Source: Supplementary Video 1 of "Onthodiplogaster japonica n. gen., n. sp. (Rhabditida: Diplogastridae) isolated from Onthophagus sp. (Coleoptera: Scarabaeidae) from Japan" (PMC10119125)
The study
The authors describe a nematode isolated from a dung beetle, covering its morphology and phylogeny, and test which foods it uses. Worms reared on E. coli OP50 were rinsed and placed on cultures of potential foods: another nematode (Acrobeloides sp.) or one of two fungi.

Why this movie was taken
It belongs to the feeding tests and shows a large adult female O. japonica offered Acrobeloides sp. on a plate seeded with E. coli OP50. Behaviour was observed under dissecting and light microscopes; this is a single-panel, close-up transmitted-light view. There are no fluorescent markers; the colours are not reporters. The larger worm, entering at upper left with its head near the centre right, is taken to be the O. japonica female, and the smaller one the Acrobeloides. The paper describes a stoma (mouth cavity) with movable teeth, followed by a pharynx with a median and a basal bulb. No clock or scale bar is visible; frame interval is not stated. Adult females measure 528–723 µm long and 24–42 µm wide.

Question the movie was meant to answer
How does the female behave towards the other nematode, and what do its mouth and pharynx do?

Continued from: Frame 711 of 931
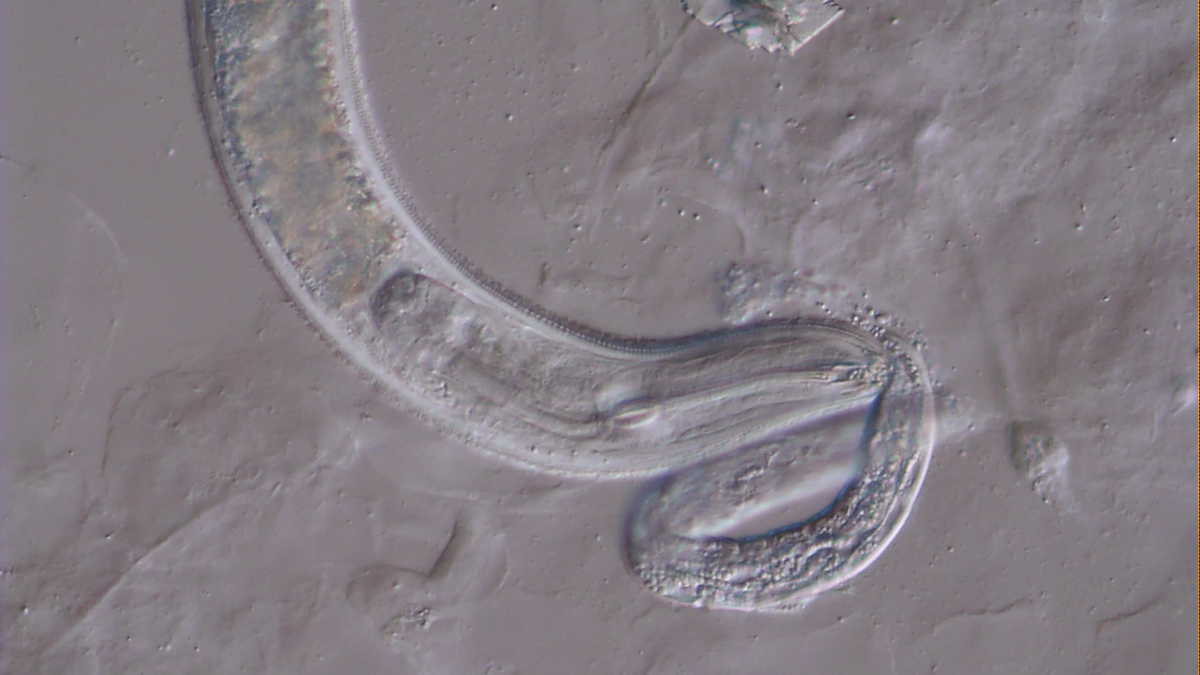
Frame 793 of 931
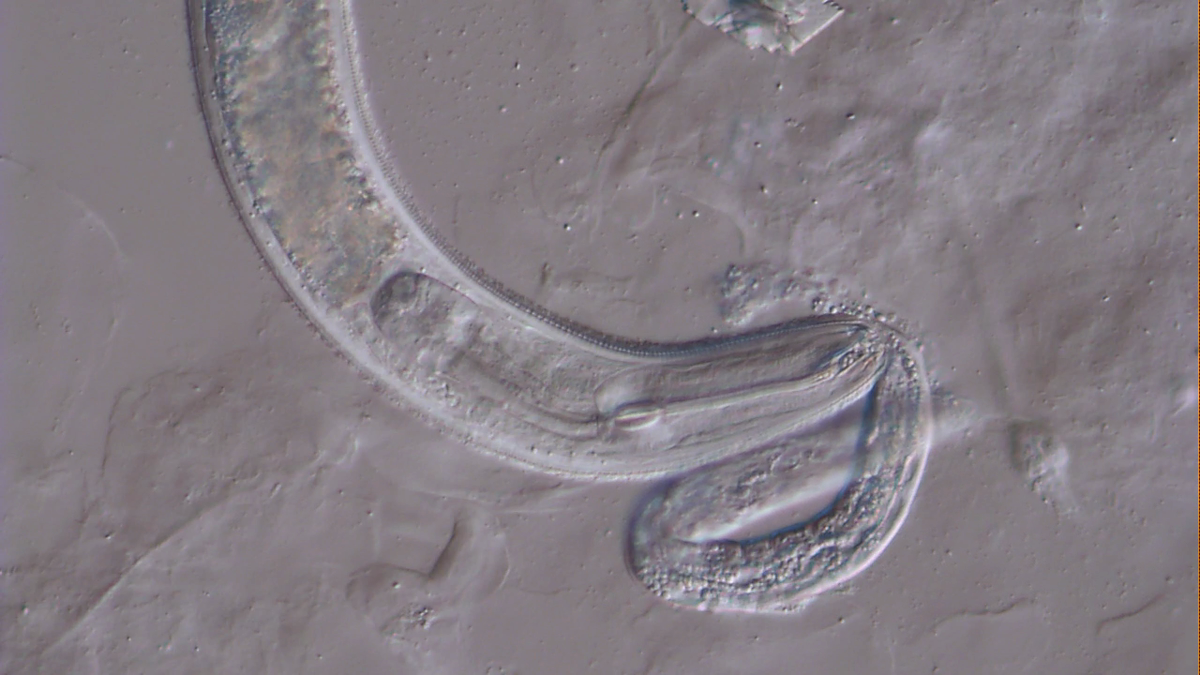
The female is now re-aiming her mouth while her pump stays closed. From about mid-interval her lip end swings steadily away from the prey's fold, and the stoma tilts with it until the front of the pharynx bends just behind the mouth. Lips, stoma and pharynx turn together, which fits body-wall muscle shortening one side of the head, rather than a tooth stroke. She probably does this to lever the wound or reach fresh tissue, since her lips stay on the prey. The earlier slanting of the stoma may likewise have been head bending.

Her median-bulb lumen remains a slim spindle at every sampled moment. The channel's edges become sharper, but without a matching bulb opening this is not a suction stroke. Small refractile bodies stand out between the stoma walls by the end, probably prey granules waiting to be drawn in, although tooth facets could look similar. The prey neither struggles nor follows the turn appreciably, and its fold remains packed.

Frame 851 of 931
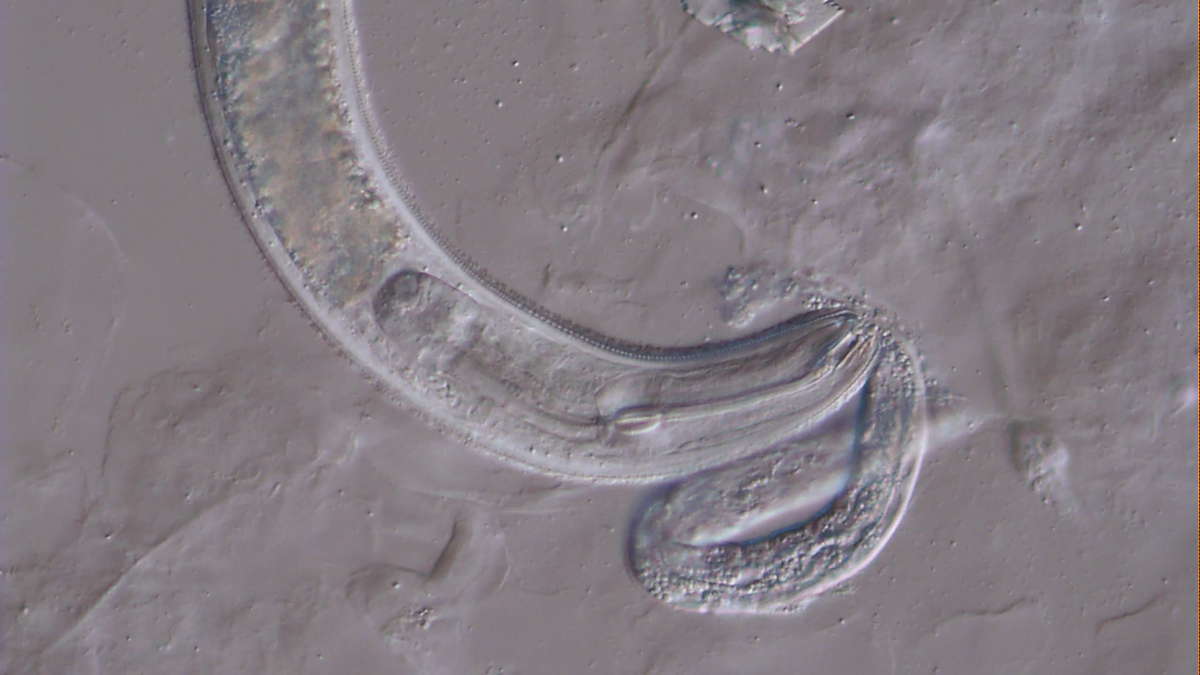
The female takes another suction stroke after her long rest. From about frame 806 her anterior channel becomes double-edged and her median-bulb lumen rounds from spindle to oval, then both shut abruptly near frame 840. The small refractile bodies between her stoma walls remain there during most of the opening, and a string of them reaches back into the mouth of the channel. This supports reading them as prey granules under suction by radial muscle, rather than tooth facets. A small inclusion sits in the open bulb, but no train passes along the channel, so little is swallowed.

The stoma empties only as the pump closes. Within about two to four frames the granules are gone, clumps lie at the lips, and paired refractile bars stand out on either side of a clear gap. The collapsing lumen may have flushed loose granules forward, or the mouthparts may have swept them out. The bars are probably a tooth or stoma walls resetting as the muscle relaxes. Focus is steady and the head scarcely turns in those frames, so tilt is an unlikely cause.

The basal bulb shows no matching opening, and the prey's packed fold neither struggles nor visibly empties.

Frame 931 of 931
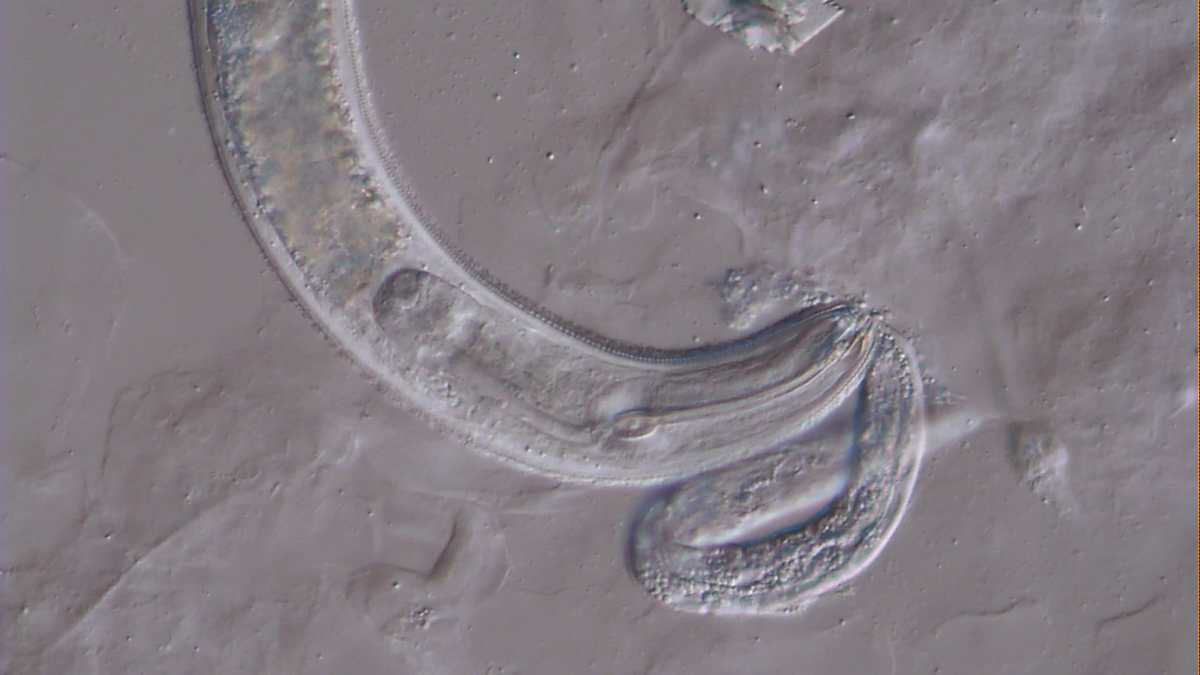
The female ends the movie still feeding, with her pump opening once more after a rest of about 70 frames. Her anterior channel and median-bulb lumen stay narrow until about frame 914, when the channel becomes double-edged and the spindle rounds into an oval, as expected if radial muscle pulls the lining apart. As this begins, small refractile bodies appear first at the lips, then just inside, then deep between her stoma walls within a few frames. They are probably prey granules being sucked into the mouth.

The paired stoma bars hold nearly still while the lumen is closed, so they were not repeatedly rasping, then shorten and lose their open gap as the pump opens. The prey's texture stays similarly sharp. This strengthens the idea that stoma and pump move together, one mouth movement per stroke. In Pristionchus, the dorsal tooth opens as pharyngeal muscle contracts and closes after it relaxes, in an almost 1:1 ratio with pumping (PMC5677172). Here the moving bar could be tooth or stoma wall.

She never releases the prey. It remains folded and largely full without visible struggle, supporting gradual suction feeding; the initial capture was not recorded.

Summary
The female feeds by holding her lips on a wound in the prey while her pharynx works as a suction pump. Radial muscle probably opens the anterior channel and median-bulb lumen together, and relaxation lets the lining close. She is already attached at frame 1, with granules outside the prey, so its cuticle has probably been breached. Fourteen openings are visible. Three brief ones come before frame 150. From about 183 to 469 six long ones follow each other closely, and prey granules enter the mouth, channel and bulb. When the bulb closes, its load is driven backward: granules reach the basal bulb near 249 and a beaded train runs down the isthmus from 305. Further loads enter the isthmus near 357 and 403, and the last stalls behind the bulb. Afterward the openings become separated by longer closed rests, with the longest between about 690 and 806, when she also bends her head without letting go. Most clearly between frames 220 and 240 the prey's arm beside her mouth loses packed granules, whereas its far fold remains full, so she drains it gradually and locally.

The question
The movie answers most of this. The female treats *Acrobeloides* as food: she stays attached throughout, granules fill her pharyngeal lumen during frames 187–469, and loads pass along the isthmus at 249, 305–313 and 353–409. Her anterior pharynx and median bulb open and close together, seen by comparing the slim bulb lumen at 171 and 711 with the open one at 439 and 931. The isthmus lumen shows brightly as the bulb shuts, and the basal bulb shows no opening matched to suction. Her mouth moves with the pump: stoma parts shift at openings and again at closures, and granules enter the stoma as the last stroke begins, at 913–917. Whether the moving part is a tooth or a stoma wall cannot be told here. Arrival in the intestine is not resolved. Capture, first puncture and the prey's initial state were not recorded, so killing cannot be separated from scavenging.

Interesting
The prey never visibly struggles, even when she turns her head. It could be dead, pinned or paralysed, perhaps by pharyngeal gland secretion. Its stillness is well supported, but the cause is a guess. Filming from first contact, then freeing bitten prey and testing its response to touch, would separate these.

Strokes lengthen when she handles granules, from about 13 frames early on to 30–50 frames, and opening is slower than closing. Thick food may resist entry, so that muscle must pull longer, or she may prolong the stroke through neural control. The timing is well supported, the cause a guess. Offering fluids of known viscosity, with and without particles, while recording pharyngeal muscle activity would separate these.

Late strokes are separated by long closed rests, begin while a row of granules sits stalled behind the bulb, and carry few granules. The stalled food could slow pumping, or the tissue within reach could be used up, or she could be sated. The rests are well supported, but one animal cannot show the cause. Comparing hungry with fed females, and fresh with drained wounds, would test this.

